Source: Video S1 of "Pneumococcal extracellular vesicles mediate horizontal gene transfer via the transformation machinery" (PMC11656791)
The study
The authors purify extracellular vesicles (pEVs) from pneumococcal culture supernatants by size exclusion chromatography and ask whether DNA is associated with them, where it is located, and whether it can reach other pneumococci.

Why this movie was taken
It is part of the single-particle imaging of purified pEVs in liquid; the sample is a vesicle preparation, not bacterial cells. The text gives strain D39 (encapsulated) for this imaging; the video caption does not repeat the strain. PicoGreen, a dye for double-stranded DNA that does not cross membranes, is false-coloured green; DiD, a lipophilic dye for the vesicle membrane, is magenta. The panels are unlabelled, but by colour they are the DNA channel (left), membrane channel (middle) and overlay of the same field (right), where overlap looks white. Both channels were recorded simultaneously with two cameras on a spinning disc confocal: single plane, 25°C, 50 ms exposures without delay. The channels may be slightly misaligned by chromatic aberration. No clock is shown. Scale bar 5 µm.

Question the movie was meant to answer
How are the DNA and membrane signals positioned relative to each other, and how does each move over time?

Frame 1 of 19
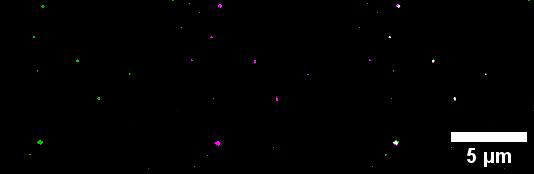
These are vesicles shed by pneumococci, suspended in liquid with no cells present. In a Gram-positive bacterium, such vesicles are thought to bud from the cytoplasmic membrane and escape through the thick peptidoglycan wall. In pneumococcus they measure roughly 25–250 nm (PMC5893880), so each spot marks a particle without resolving its shape, and brightness reflects dye load, clustering or focus as much as size. DiD sits in the lipid bilayer, while PicoGreen reports double-stranded DNA it can reach. Because PicoGreen should not cross an intact membrane, DNA signal on a vesicle favours DNA exposed on its outer surface, although leaky vesicles could also admit the dye.

At this moment most of the clear particles carry both labels: six or seven DNA spots have a DiD partner at the matching position. One clear membrane spot lacks detectable DNA, and a few faint DNA spots, two of them at the field edge, lack detectable membrane, perhaps a DNA-free vesicle and free DNA, or partners too dim to see. The particles are sparse, so chance overlap of this many pairs is unlikely, but one frame cannot prove attachment. Brownian motion supplies the test: a vesicle about 100 nm wide should wander roughly a micrometre per exposure in water, so bound DNA must follow its membrane's random path, while separate particles should quickly part.

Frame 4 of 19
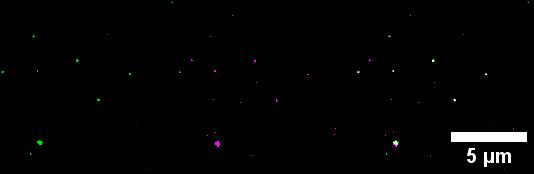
Most of these vesicles are not diffusing freely. Over about 150 ms, assuming each movie frame is one exposure, a free 100 nm vesicle should wander well over a micrometre, yet most paired spots stay within roughly 0.1 µm. They are probably adsorbed to the glass, though the movie does not show what holds them. Fast free vesicles would smear during each exposure and might be missed, so sharp spots favour slow particles. The persistent DNA–DiD pairing argues against chance crossings, but not against DNA and membrane sticking to the surface independently.

The mobile particles are a better test. The doubly labelled particle at the top edge goes within two frames, DiD first and a weakened DNA signal one frame later, probably by leaving the focal plane or field. By the latest frame another arrives at the left edge carrying both signals. Near-simultaneous departure and shared arrival fit DNA travelling with its vesicle.

One of the faint unpaired DNA spots, in the upper left, gains a stationary DiD partner from the next frame onward, so it was probably a dimly labelled vesicle. The membrane spot without detectable DNA remains unpaired.

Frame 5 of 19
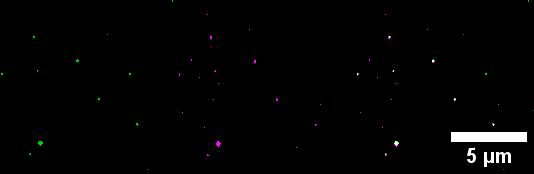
The DNA and membrane of a mobile vesicle are shifting together. The particle that arrived at the left edge takes a step of roughly 0.15–0.2 µm, and its PicoGreen and DiD signals move in the same direction by about the same amount. That fits DNA physically attached to the vesicle better than two objects passing by chance, though it is only one step. It is also short for a free 100 nm vesicle over 50 ms, so this particle may be larger, loosely tethered or slowed near a surface.

A second doubly labelled particle appears below the middle of the field, to the right of the large bright one, with both signals brightening together, probably as it enters the focal plane.

Some stationary vesicles change in only one channel: one loses detectable DiD while its DNA stays put, and two others gain stronger DiD beside existing DNA. This is probably weak dye signal crossing the detection limit, so a missing partner in one frame does not show separation or DNA-free membrane.

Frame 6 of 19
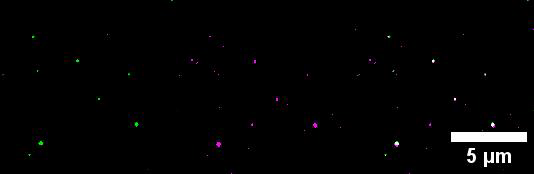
The doubly labelled vesicle to the right of the large bright one is probably moving further into the focal plane. Its PicoGreen and DiD signals both grow larger and brighter in one step, while it shifts sideways by less than 0.1 µm. The vesicle near the left edge does the reverse: its DNA and membrane signals fade together, probably as it drifts out of focus. Two particles changing in opposite directions, each with its channels in step, rules out a field-wide change in illumination and fits DNA carried on or in the same particle as the membrane.

The vesicle that lost detectable DiD beside its persistent DNA has regained it, which supports the earlier reading of signal dropout, not separation. A membrane spot without detectable DNA has appeared between the two brightest vesicles. It could be a DNA-free vesicle or one with too little DNA to see, but a single frame cannot distinguish these from noise. The other paired vesicles hardly move.

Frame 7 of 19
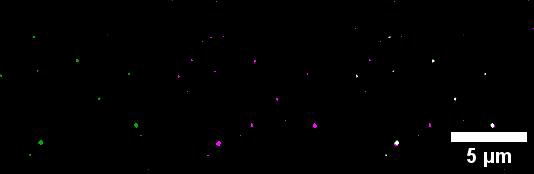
The vesicle near the left edge has probably drifted back into focus, because its PicoGreen and DiD signals strengthen together after fading together in the last frame. Both also sit roughly 0.1 µm closer to the edge. This shared recovery supports the focus explanation over loss of DNA or membrane dye, and DNA carried on or in the vesicle explains it most simply.

The membrane spot between the two brightest vesicles persists in place and strengthens, still with no detectable DNA. That makes noise less likely: it is probably a vesicle with no DNA, or with too little accessible DNA to see. Together with the long-standing DiD-only spot, it suggests that DNA content varies between vesicles. The opposite case also appears: a small, faint DNA spot just below the right bright vesicle, with no DiD yet.

The other paired vesicles barely move, consistent with surface attachment. PicoGreen looks dimmer across the DNA panel, but the two brightest vesicles show little matching loss in the overlay, so this is probably a display effect and not DNA release.

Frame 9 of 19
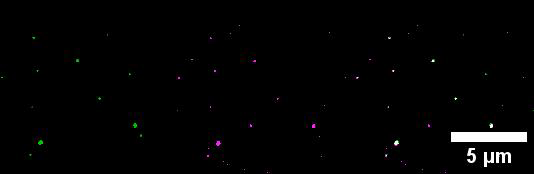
Membrane and DNA continue to share position and small movements, with weak signals coming and going around a mostly surface-held population. The left-edge vesicle creeps about 0.1 µm downward over two successive steps, with PicoGreen and DiD moving together. The right-hand bright vesicle also shifts slightly sideways in both channels, while other particles do not shift the same way, so stage drift alone does not explain it. These confined motions fit particles that are loosely tethered, with DNA attached to or inside each one.

The DiD-only spot between the two brightest vesicles all but vanishes for one frame and then returns almost in place, still without detectable DNA. The lowest left vesicle likewise loses and regains DiD beside persistent DNA, whereas the rightmost small vesicle, paired in the last two noted frames, fades to a trace of DiD and then loses it. These dropouts fit fluctuating focus or weak dye signal better than membrane loss. The small DNA spot below the right bright vesicle strengthens, with only a speck of DiD beside it. A faint particle appears above the left bright vesicle in both channels, possibly another DNA-bearing vesicle entering focus, but one dim frame is weak evidence.

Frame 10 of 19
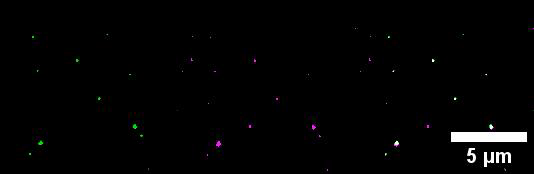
The left-edge vesicle has probably left the focal plane or field, because its PicoGreen and DiD signals are lost together in one step. That is how DNA carried on or in the vesicle should behave, since neither label remains at the old position. A faint membrane spot lies about 0.5 µm away, but with no visible DNA it cannot be confidently identified as the same particle.

The small DNA spot just below the right bright vesicle brightens and now has a clear DiD partner, so it is probably a dim vesicle coming into focus and not free DNA. The small rightmost DNA spot also regains a weak DiD signal at the matching position, again membrane near the detection limit. At the bottom edge, a faint DNA spot seen on and off since the start shows DiD for the first time.

The faint particle above the left bright vesicle loses its DNA signal, and the weak DiD spot nearby is displaced, so its pairing remains uncertain. The DiD-only spot between the two brightest vesicles persists, and most other pairs stay put. A slight membrane fringe below the left bright vesicle is too small to distinguish from channel misalignment.

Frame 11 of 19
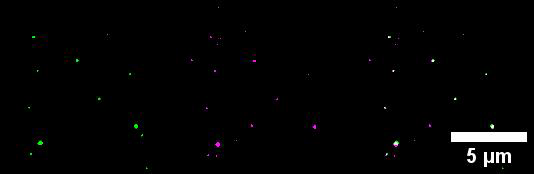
The uncertain particle above the left bright vesicle now looks like a mobile vesicle carrying DNA: PicoGreen returns and DiD strengthens at matching positions, about 0.35 µm from the faint membrane spot in the previous frame. It has probably moved into better focus, so its earlier loss of DNA signal was more likely dropout than separation, although a second vesicle arriving nearby is possible.

The right bright vesicle steps sideways by just under 0.1 µm in both channels, again fitting DNA bound to or inside it. The small particle below it keeps its DNA but loses detectable DiD. The DiD-only spot between the two brightest vesicles shifts about 0.1 µm without gaining DNA signal. A new DiD-only spot below the left bright vesicle could be a DNA-poor vesicle, but one frame is weak evidence.

The left bright vesicle's membrane fringe is clearer, about 0.1 µm below its DNA centre. The lowest left vesicle shows a similar offset, so channel misalignment could explain it; it does not yet place DNA on one side.

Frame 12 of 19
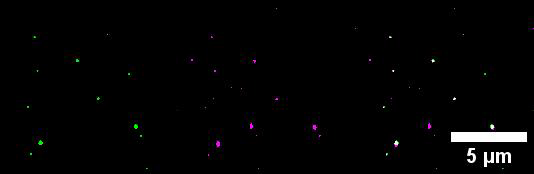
The surface-held vesicles jiggle independently while each keeps its DNA and membrane together. The mobile particle above the left bright vesicle shifts just under 0.1 µm sideways in both PicoGreen and DiD, its DiD now very faint, while the paired vesicle near the top of the field shifts a similar distance the opposite way, again in both labels. Stage drift cannot produce opposite steps, so these are probably separate tethered particles, each with DNA on or in it.

The small DNA spot just below the right bright vesicle regains its DiD partner, which supports a dim vesicle over free DNA. The rightmost small vesicle loses its weak DiD again, which fits dropout near the detection limit.

The DiD-only spot between the two brightest vesicles brightens and enlarges, yet still shows no PicoGreen. Poor focus now explains its missing DNA less well, strengthening the case for a DNA-poor vesicle or DNA the dye cannot reach. The DiD-only spot below the left bright vesicle is gone, so it remains unconfirmed.

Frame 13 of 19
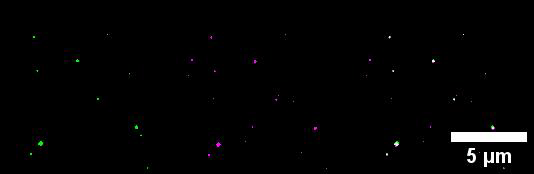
The right bright vesicle is probably starting to leave focus: its PicoGreen falls by about 40% and its DiD by about two-thirds in one step, while both labels stay within about 0.1 µm of where they were. The mobile vesicle above the left bright one goes further, its PicoGreen vanishing together with what was left of its DiD. This repeats the loss seen at the left edge and fits DNA and membrane belonging to one particle. Bleaching is less likely, since it would have to dim two different dyes at once while neighbours stay bright.

The paired vesicle near the middle of the field dims in both channels while barely moving, probably through a small focus change.

The DiD-only spot between the two brightest vesicles shrinks sharply and stays nearly in place, so its earlier brightening was transient, probably vertical wobble of a tethered vesicle. It has still shown no DNA signal, even at its brightest.

The particle below the right bright vesicle loses its DiD partner again while its DNA persists, so its membrane sits near the detection limit. The rightmost DNA spot fades to about a third, still without DiD. Scattered faint DiD specks, present in every frame so far, are too weak and brief to identify. The other pairs barely move.

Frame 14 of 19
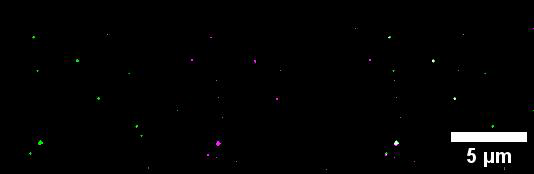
The right bright vesicle continues the fade that began one frame earlier: its PicoGreen falls by about half again, within 0.1 µm of its previous position, and its already weakened DiD drops below detection. Because both labels have declined together over two steps, the vesicle has probably moved partly out of focus, with DiD lost first. Membrane bleaching or separation remains possible. No comparably bright DiD spot appears nearby, so the frame does not show membrane moving away from DNA.

The DiD-only particle between the two brightest vesicles also disappears, still without showing PicoGreen. The small pair in the upper left loses DiD while its DNA stays unchanged in place.

The mid-field vesicle's DiD recovers beside its DNA, and its DNA brightens too, supporting transient dimming. The left bright and lowest left vesicles stay paired, with DNA again slightly above membrane in both; this shared offset still fits channel misalignment.

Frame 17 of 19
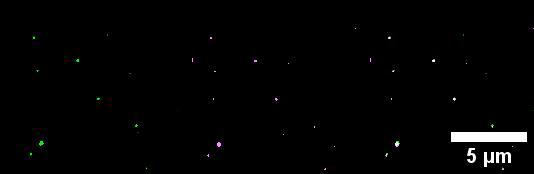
The right bright vesicle still has its membrane: DiD returns faintly beside its nearly stationary DNA, then remains detectable as a small spot, though weaker than before. That favours a temporary loss of focus or weak signal over separation. The small upper-left pair regains DiD, loses it for one frame and regains it, again while its PicoGreen stays put.

The left bright vesicle wobbles by roughly 0.1 µm to one side and partly back, with both labels following the excursion, as expected for DNA attached to or inside a tethered particle.

The small DNA spot below the right bright vesicle moves about 0.3 µm toward it in successive steps, then nearly fades. It shows no DiD partner now, but it has paired in earlier frames, so a vesicle with undetected membrane is likelier than free DNA. A flexible tether might allow this motion, but so few steps cannot show attraction.

The rightmost small DNA spot stays dim and has shown no DiD for several frames, so its membrane partner is no longer just flickering. The bottom-edge DNA spot regains a DiD partner in the latest frame. The long-standing DiD-only particle still lacks PicoGreen; DiD simply renders paler in this frame, so whiteness alone does not indicate DNA.

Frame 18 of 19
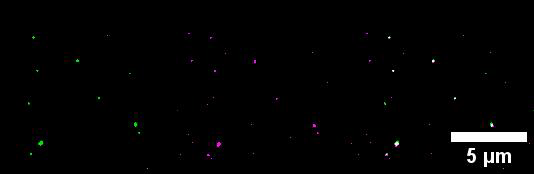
The right bright vesicle has probably come back into focus: its PicoGreen and DiD grow stronger together, and both shift by roughly 0.1 µm in the same direction. This weakens the bleaching or membrane-separation explanation for its earlier DiD loss.

The small DNA spot just below it recovers too, again with a DiD partner at the matching position. Having paired on several earlier occasions, it is most likely a dim, loosely held vesicle.

Above the left bright vesicle, a DNA spot appears with only very faint DiD beside it. It could be a vesicle entering focus, possibly the mobile one lost earlier, but the membrane signal is close to the level of the scattered specks, so the pairing is tentative.

The long-standing DiD-only particle persists without PicoGreen. Another DiD-only spot appears above it, but one frame cannot show whether it is a DNA-poor vesicle. The pair at the bottom edge loses its DiD while its DNA dims slightly, consistent with signal dropout.

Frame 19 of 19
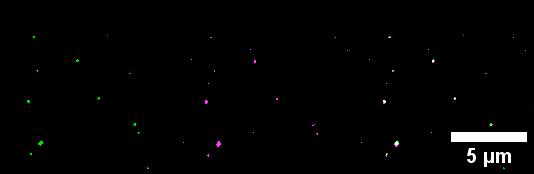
The vesicle above the left bright one is now clearly a DNA-bearing particle: its PicoGreen strengthens and a robust DiD signal appears at the matching position, with the DNA about 0.1 µm from its previous place. It has probably come into focus, which settles last frame's tentative pairing, though whether it is the same mobile vesicle seen earlier remains unknown.

The right bright vesicle fades again in both labels, its DiD more strongly, which continues its focus wobble. The small particle below it keeps its DiD partner for a second frame, supporting a dim vesicle. The long-standing DiD-only particle weakens and the one above it vanishes, while the bottom-edge DNA brightens without detectable DiD, so that pairing remains uncertain.

Across the movie, most DNA stays with membrane and shares its movements, appearances and losses. That supports physical association; PicoGreen's impermeability favours surface DNA, but these unresolved spots cannot show which side of the membrane it occupies.

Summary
Pneumococcal vesicles, shed as small membrane particles, appear here to carry double-stranded DNA. At 50 ms per frame, an assumption because no clock is shown, the movie lasts about 0.9 s. At the start, six or seven particles carry both PicoGreen and DiD. Most barely move, whereas a free 100 nm vesicle should wander about a micrometre per exposure, so they are probably held at a surface. Fast vesicles would smear and may be missed.

The mobile particles say more. One doubly labelled vesicle is lost from the top edge within two frames (0.1 s). Another arrives at the left edge in frame 4 (0.15 s), steps with both labels in frame 5 and disappears from both channels in frame 10 (0.45 s). The right bright vesicle appears in frame 5, dims in both labels from frame 13, loses detectable DiD in frame 14 (0.65 s), then recovers both nearly in place by frame 18. Above the left bright vesicle, a particle is faintly paired in frame 9, clearly paired in frame 11 (0.5 s) and lost in frame 13, and a paired particle is there again in frame 19 (0.9 s). Focus changes probably explain most of these losses.

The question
The movie answers partly. Most DNA spots coincide with membrane within roughly 0.1 µm, and the two signals usually move, appear and disappear together. Most pairs stay almost still (frames 1, 6, 11, 14 and 19), but their small frame-to-frame wobbles match between channels (pooled correlation about 0.6), while the DNA of one particle does not follow the membrane of another (about 0). This shared wobble, with shared entry (5–6), fading (13) and loss (10), is the best evidence for attachment. DiD-only particles with no PicoGreen at all argue against DiD bleeding into the DNA channel.

Some signals do not pair, notably in frame 14, but dropout is likely: PicoGreen on most held spots stays level or rises, so general bleaching of the DNA dye is not the cause. The spots are unresolved, and the membrane–DNA offset varies across the field as misalignment would, so DNA location is unsettled: PicoGreen's impermeability favours outer-surface DNA, but leaky vesicles could also stain.

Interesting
1. DNA load seems to vary. One DiD-only particle persists in frames 1–19, and another shows no PicoGreen even at its brightest in frame 12. They could be DNA-free vesicles, vesicles with protected DNA, or dye aggregates. Confidence is moderate. Staining with a permeant DNA dye and a DiD-only control without vesicles would separate these.

2. Vesicles wobble independently by up to about 0.1 µm but stay in place. A flexible tether, perhaps exposed DNA or capsule material, could hold them to the glass. The confinement is fairly certain; the tether is a guess. DNase treatment, unencapsulated vesicles and passivated glass would test it.

3. Some DNA lacks membrane for long stretches. A faint, stationary PicoGreen spot in the upper part of the field has no clear DiD in frames 6, 11, 14 and 19, and the rightmost small spot, intermittently paired until frame 11, has no DiD in frames 12–19 while its DNA also dims. These could be free DNA stuck to the glass, or vesicles too dim in DiD. Confidence is low. A brighter membrane dye, DNase, and membrane-free DNA as a control would help.

